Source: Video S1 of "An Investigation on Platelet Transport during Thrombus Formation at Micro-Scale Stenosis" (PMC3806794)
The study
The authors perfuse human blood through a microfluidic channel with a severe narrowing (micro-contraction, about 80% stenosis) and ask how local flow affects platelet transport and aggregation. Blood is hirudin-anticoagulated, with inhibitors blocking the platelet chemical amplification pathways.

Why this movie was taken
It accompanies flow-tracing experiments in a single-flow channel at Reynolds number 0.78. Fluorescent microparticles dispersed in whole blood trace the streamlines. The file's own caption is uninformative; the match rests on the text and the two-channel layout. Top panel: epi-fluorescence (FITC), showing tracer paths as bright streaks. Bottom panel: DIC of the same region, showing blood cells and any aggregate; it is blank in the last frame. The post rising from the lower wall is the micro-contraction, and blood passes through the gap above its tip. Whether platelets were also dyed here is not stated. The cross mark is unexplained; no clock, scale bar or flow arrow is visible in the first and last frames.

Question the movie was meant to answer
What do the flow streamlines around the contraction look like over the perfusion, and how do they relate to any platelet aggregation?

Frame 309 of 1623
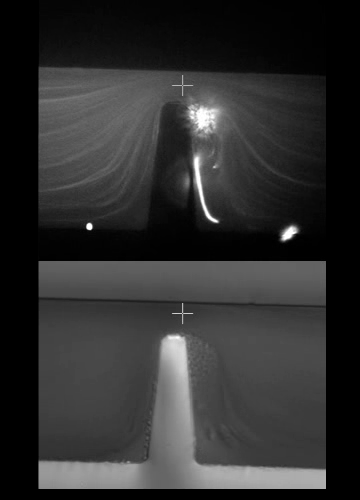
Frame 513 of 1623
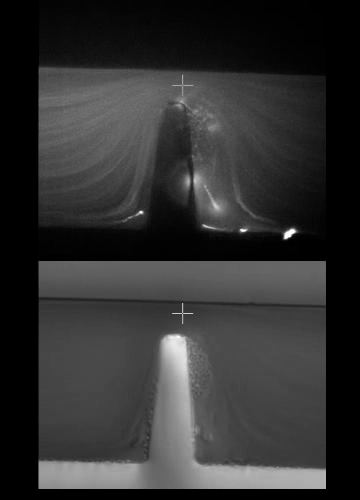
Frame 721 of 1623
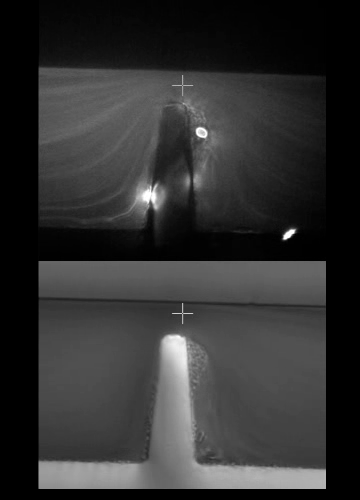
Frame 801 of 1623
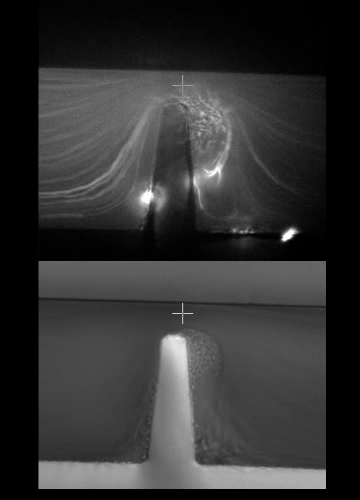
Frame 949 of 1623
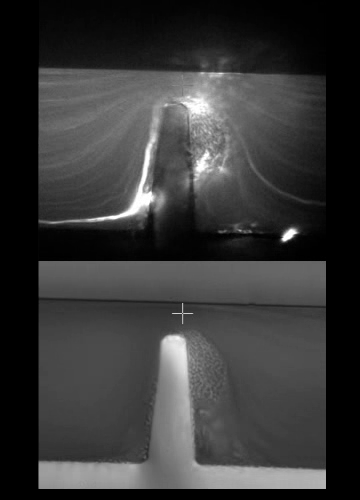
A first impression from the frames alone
The aggregate keeps its place while its contents travel through it, faster at the outer face than near the post. Seen: bright sources appear at or cross the tip, creep down through the mass and disappear near its lower end or outer margin. This occurs in several episodes (about 274-460, 630-766, 870-940, 900-1210, 1318-1549). Sources on the upstream flank (652-1609) and on the flank below (276-721) stay fixed, which rules out stage drift. Two sources at the outer edge moved roughly three times faster than those near the post. Established: with amplification blocked, GPIb-von Willebrand factor bonds and tethers are reversible. Inference: the clot may behave as a sheared, treadmilling layer with gain at the tip and loss below, so steady size would hide continuous turnover. The sources are probably tracer, so platelet motion itself is inferred.

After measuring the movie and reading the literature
A platelet clot that slowly flows in place
In one filmed clot of blood platelets behind a narrowing, the clot stayed in place while its grainy contents crept steadily downstream, faster at the outer face than beside the wall, so it probably replaced its material about every three minutes.

Platelets that gather behind a sharp narrowing are usually described by the size of the clot they build. This movie, taken to show vortices, lets one ask whether the platelets stay put. In this one clot they do not. The limits come first: there is one movie and one focal plane, bead steps could not be matched to neighbouring granule steps, and the labelling and blocking tests that would settle turnover and its cause cannot be run here.

The first reader saw bright specks creeping through the clot and inferred that the clot flows, noting that the specks might be tracer sliding over something static. The DIC panel settles that, because it shows the clot's own granules. From frame 780 they move downstream in 93 of 99 image pairs near the post, 92 of 99 at mid-depth and 81 of 99 at the outer face; unrelated pairs give chance. Speed rises from 1.2 pixels per image beside the post to about 3.1 outside and extrapolates to zero near the post edge. Outer beats inner in 71 of 99 pairs. Granules stuck upstream read 0.01, and a rigid shift creates no false gradient. Stage drift is below a pixel. In the three time blocks before frame 770 inner granules also move down, but the gradient is not resolved.

'Keeps its place' needs narrowing. The early clot is unstable: most of it is lost around frames 613-625 and then regrown. It doubles after frame 780, and only from about frame 1000 is area nearly constant, at 1807 +/- 157 pixels, falling about 9%. In that period flux through the clot is 55 near the top, 69 at mid-height and 42 near the bottom, while net area loss is about 5% of the flux. This fits gain above and loss below, with replacement in about 28 images, roughly three minutes on an approximate clock. Return flow at another depth would mimic part of this.

The best reading is a soft mass of reversibly held platelets dragged by the blood. Graded motion is seen; turnover is inferred; VWF-GPIb bonding is untested background.

The source paper uses the movie for vortices (Fig. 10). Its Fig. 7 shows labelled fraction collapsing near 700 s, a possible trace of turnover that the authors explain by reduced delivery. A review describes translocating platelets and a loose surface over a stable core. What remains new is the velocity profile and replacement time; the key earlier study was not available to me.

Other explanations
1. Tracer sliding through a static clot: rejected for the mass, since granules themselves move. Single beads may still slip; their steps did not match nearby granules, and one track mean differs (2.07 against 1). 2-3% as the whole explanation.
2. Drift, focus or splicing: rejected by fixed features, rigid-shift and far-pair controls. Under 1%.
3. Rigid sliding down the post: disfavoured after frame 780, where the gradient excludes zero in 4 of 4 blocks; not excluded before 770, where it includes zero in 3 of 3. Some wall slip remains possible. 5%.
4. Closed circulation with return flow at another depth: no in-plane return seen, and flux falls below, but falling flux could also be motion out of the focal plane. 15%.
5. Breaking off and regrowing: real and large at frames 607-643, when most of the clot is lost, and streaks shed at 682. It probably dominates loss before frame 780. After that, lines continue for tens of images. 10% as the main cause in the late period.
6. False gradient from passing blood in front of the clot: free flow gives no coherent displacement (c about 0.1). The outer column is noisiest (13 of 99 upward). 3%.

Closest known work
Nearest opened: PMC6763557 (review). Same: labile VWF-GPIb bonds, platelets translocating into the low-shear zone behind a stenosis, loosely held surface platelets, rolling aggregates at extreme shear. Differs: it describes a stable, consolidated core; here motion is resolved down to the layer nearest the post. What is left as new: a measured velocity profile across one such clot, and an estimated replacement time at near-constant area. Its primary source (Nesbitt 2009) was not among my search results and I have not read it; it may describe part of this.
PMC12687593 (opened; simulations): small VWF-platelet aggregates form and dissolve repeatedly. Same: reversibility. Differs: freely carried, no persistent wall clot with internal flow.
PMC3806794 (source, opened): same movie, different question; Fig. 7 shows changing labelled fraction.
Abstracts only: PMC7488753 (VWF domains and aggregation), PMC10358939 (flow through and around aggregates as porous media), PMC6627598 (thrombi in stenotic channels on collagen). None mentions an internal velocity field in the abstract.

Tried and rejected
Against or limiting the reading: bead and granule steps uncorrelated; the first track's mean 2.07 against granule 1; gradient unresolved in 3 of 7 blocks; outer slower than inner in 27 of 99 pairs, outer upward in 13 of 99; plateau area falls about 9%; lag-2 speeds are 10-20% lower than lag-1 in the inner half, so speeds are uncertain by that much, and lag 3 is unreliable further out; a large shedding event at frames 607-643, which shows the low area at frame 625 is at least partly real, though segmentation also misses thin clot.
Methods dropped: raw DIC correlation near the post, biased low by the bright edge; outer windows before frame 780, with peaks at the search limit. Flux assumes zero speed at x=185 and a segmented outer edge, so it is approximate. A check was a syntax error.

